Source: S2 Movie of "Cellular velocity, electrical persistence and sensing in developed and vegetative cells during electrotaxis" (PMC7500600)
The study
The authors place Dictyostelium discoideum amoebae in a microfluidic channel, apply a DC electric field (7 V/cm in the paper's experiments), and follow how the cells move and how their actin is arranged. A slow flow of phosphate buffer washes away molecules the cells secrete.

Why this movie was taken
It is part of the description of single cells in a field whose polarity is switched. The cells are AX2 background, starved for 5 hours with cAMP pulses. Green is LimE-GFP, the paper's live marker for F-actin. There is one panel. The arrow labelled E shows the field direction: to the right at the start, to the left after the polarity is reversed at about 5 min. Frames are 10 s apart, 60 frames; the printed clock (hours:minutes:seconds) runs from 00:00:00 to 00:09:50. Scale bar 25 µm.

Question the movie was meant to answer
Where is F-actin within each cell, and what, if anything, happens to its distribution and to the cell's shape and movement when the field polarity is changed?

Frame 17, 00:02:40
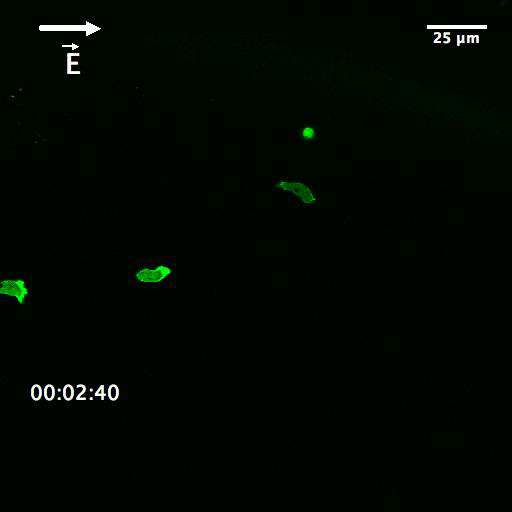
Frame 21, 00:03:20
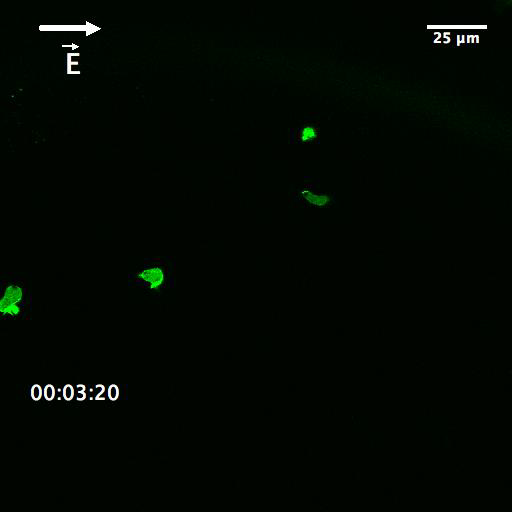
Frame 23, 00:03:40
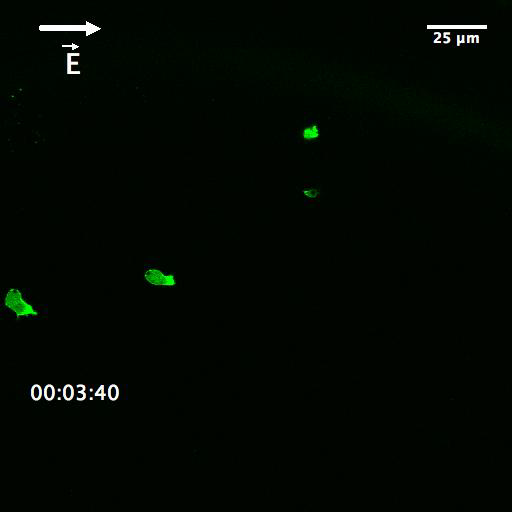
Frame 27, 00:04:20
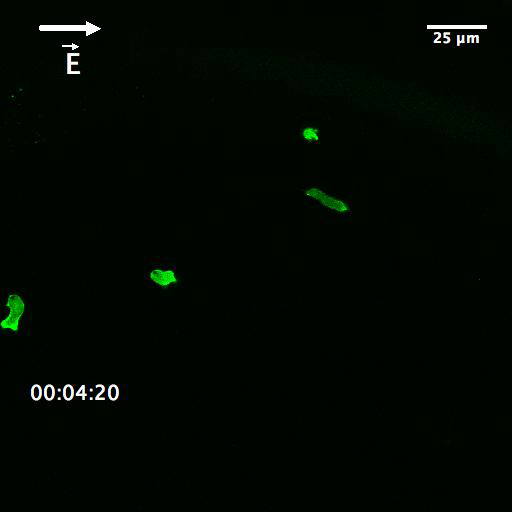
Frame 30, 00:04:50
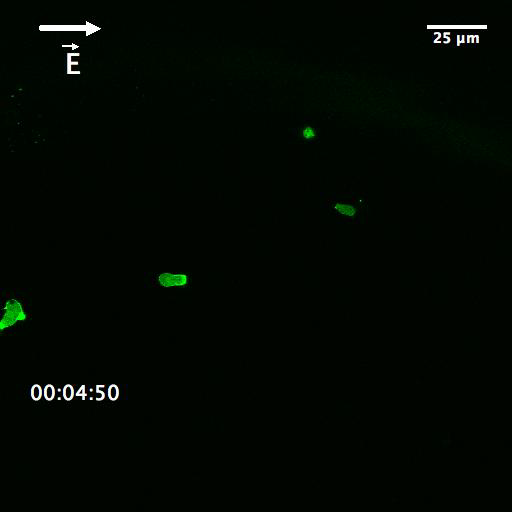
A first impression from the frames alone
The turn toward the new cathode may be the next swing of a front that was already rocking from side to side. Seen: the rear of this cell stays roughly in place while its F-actin-rich front swings. It points cathode-ward at 2:40, sideways and anode-ward at 3:00, cathode-ward at 3:40, anode-ward at 4:20-4:40, and to the old cathode side again at 5:10-5:40. It then swings to the opposite side at 6:10-6:40. Only this last swing persists and becomes migration, and it is the first one after the field has made that direction cathodal. Inference: the field may not have steered the turn. The cell may sample both directions intrinsically, roughly every 80-120 s, and the field may only prolong the swing that matches it. This capture model differs from the steering reading in the notes and predicts the same final direction.

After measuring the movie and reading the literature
Amoeba front zigzags; field capture not shown
One of three crawling amoebae pushed its actin-rich front alternately toward either electrode before and after the field was flipped, which resembles the usual zigzag of Dictyostelium, and the movie cannot show that the field merely caught one of these swings.

The tests that would separate capture from steering need many cells with no field, a steady field and a reversed field. The two movies do not contain them, so the mechanism is untested.

What is seen concerns one cell, 1 of 3 motile cells. Its F-actin-rich front changes sides five times between about 2:00 and 7:10, by F-actin position and by newly covered area alike, with visits of about 20-80 s. The stationary neighbour rules out frame drift. Two details need correcting. The rear is not fixed: it creeps about 14 µm in 3.5 min, mostly across the field. And the front is not simply a swinging arm: lobes on both sides coexist, clearly in 1 of 5 side changes and weakly in 2 more, though not in the last one. No rhythm is established; the spectral peak is no stronger than persistent noise gives (p = 0.31-0.59).

The likeliest account is the known right/left alternation of pseudopods in crawling Dictyostelium (PMC2668753), which in a cell moving across the field would face each electrode in turn. This is inference: published intervals of about 15 s are shorter than these visits, and random turning with short memory is not excluded.

Did the field capture the last swing? At the flip the cell already had a lobe facing the new cathode. It was lost, while an opposite lobe begun one frame earlier grew, and that visit toward the new anode was the longest complete one (70-80 s). The paper's 4.3 min response time could excuse this, but it also means that a turn about 70 s after the flip may owe nothing to the field. The key claim, that only the last swing lasted, is censored, since the front reaches the image edge at frame 40.

The other two motile cells rarely extended toward the anode before the flip (2 of 29 and 2 of 26 frames, against 6 of 17 here), and mostly passed through sideways extension afterwards, with a few isolated exceptions. So rocking is not general here. In S1, cathode-ward headings last longer than anode-ward ones in the steady field (133 against 54 s). Capture predicts this, but so does any persistent biased walk.

The paper's Fig 1B shows only the other two cells. Fig 4B pools anode-side and cathode-side actin, and Figs 5, S1 and S2 hold no front-angle time course. Related questions are treated for chemotaxis (PMC2729408) and for giant cells in fields (PMC8942472). What is left as new is one example, sound as an observation and undecidable as a mechanism.

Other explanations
1. Pure capture (field prolongs matching swings, initiation untouched), about 10%. For: alternation preceded the flip and the last swing faced the new cathode; S1 centroid headings last longer cathode-ward, though any persistent biased walk gives that. Against, in cell D: the lobe already facing the new cathode was lost; the longest complete visit (70-80 s) was toward the new anode just after the flip; before it, anode-ward visits (about 20-40 s) were near the one complete cathode-ward visit (40-50 s). The reported 4.3 min lag weakens these objections, and equally the evidence for any field action at 70 s.
2. Random turning with short memory, no ordered alternation, about 20%. Not excluded; six visits in one cell.
3. Steering of initiation or gradual turning: not tested in D. In the other two motile cells, newly gained area faced the anode in only 2 of 29 (A) and 2 of 26 (B) pre-flip frames, against 6 of 17 in D. After the flip A extended sideways (mostly 45-90°, f40-49) before facing the new cathode consistently from f51; B turned from about -16° (f34) through about -70° (f41-47) to about -115° (f51-58), then back to about -72° at f59-60. Against a simple turn: A has isolated new-cathode gains at f36 and f46-47, and B at f37.
4. Border, focus or saturation artefact, under 5%: clips angles, does not create alternation.

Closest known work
Nearest: PMC2668753 (opened): alternating right/left pseudopods without cue. Same: alternation and zigzag. Differs: no field, finer time resolution, about 15 s intervals.
PMC2729408 (opened): in cAMP gradients direction is biased without changed frequency; retracted pseudopods are worse oriented (84° vs 37°), but selective retraction is a minor route in large corrections. This is the capture-versus-steering question for chemotaxis.
PMC8942472 (opened): fields in giant Dictyostelium; wave area and lifetime rise and dorsal waves turn gradually at reversal. Differs: giant cells, 20 V/cm.
PMC3310873 (opened): excitable-cortex and memory model of zigzag, no field. PMC12088397 (opened): pseudopod competition model for chemotaxis.
Andrew and Insall 2007: seen only as a citation, not opened.
Left as new: only one example of such alternation in a small cell across a field reversal.

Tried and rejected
Periodicity: not above AR(1) noise. S1 gained-area direction: failed its positive control (mean cosine -0.04 and -0.13 in steady field although cells migrate cathode-ward), so unused. S1 centroid headings: recover cathodal bias (mean cosine 0.49, 0.35); complete visits longer cathode-ward (133 vs 54 s; 103 vs 60 s; 5-20 min after the flip 82 vs 44 s, 9 each). This goes in the direction capture predicts and against my reading, but a persistent biased walk gives the same, centroids are not fronts, and only 3 tracks cover the first 5 min (48 vs 52 s, no difference; mean cosine -0.39). Lobe counting by morphological opening gave weaker support for splitting than the eye did, so I lowered that claim. Actin vectors of dim, blurred cell B were too short to use; gained area was used.

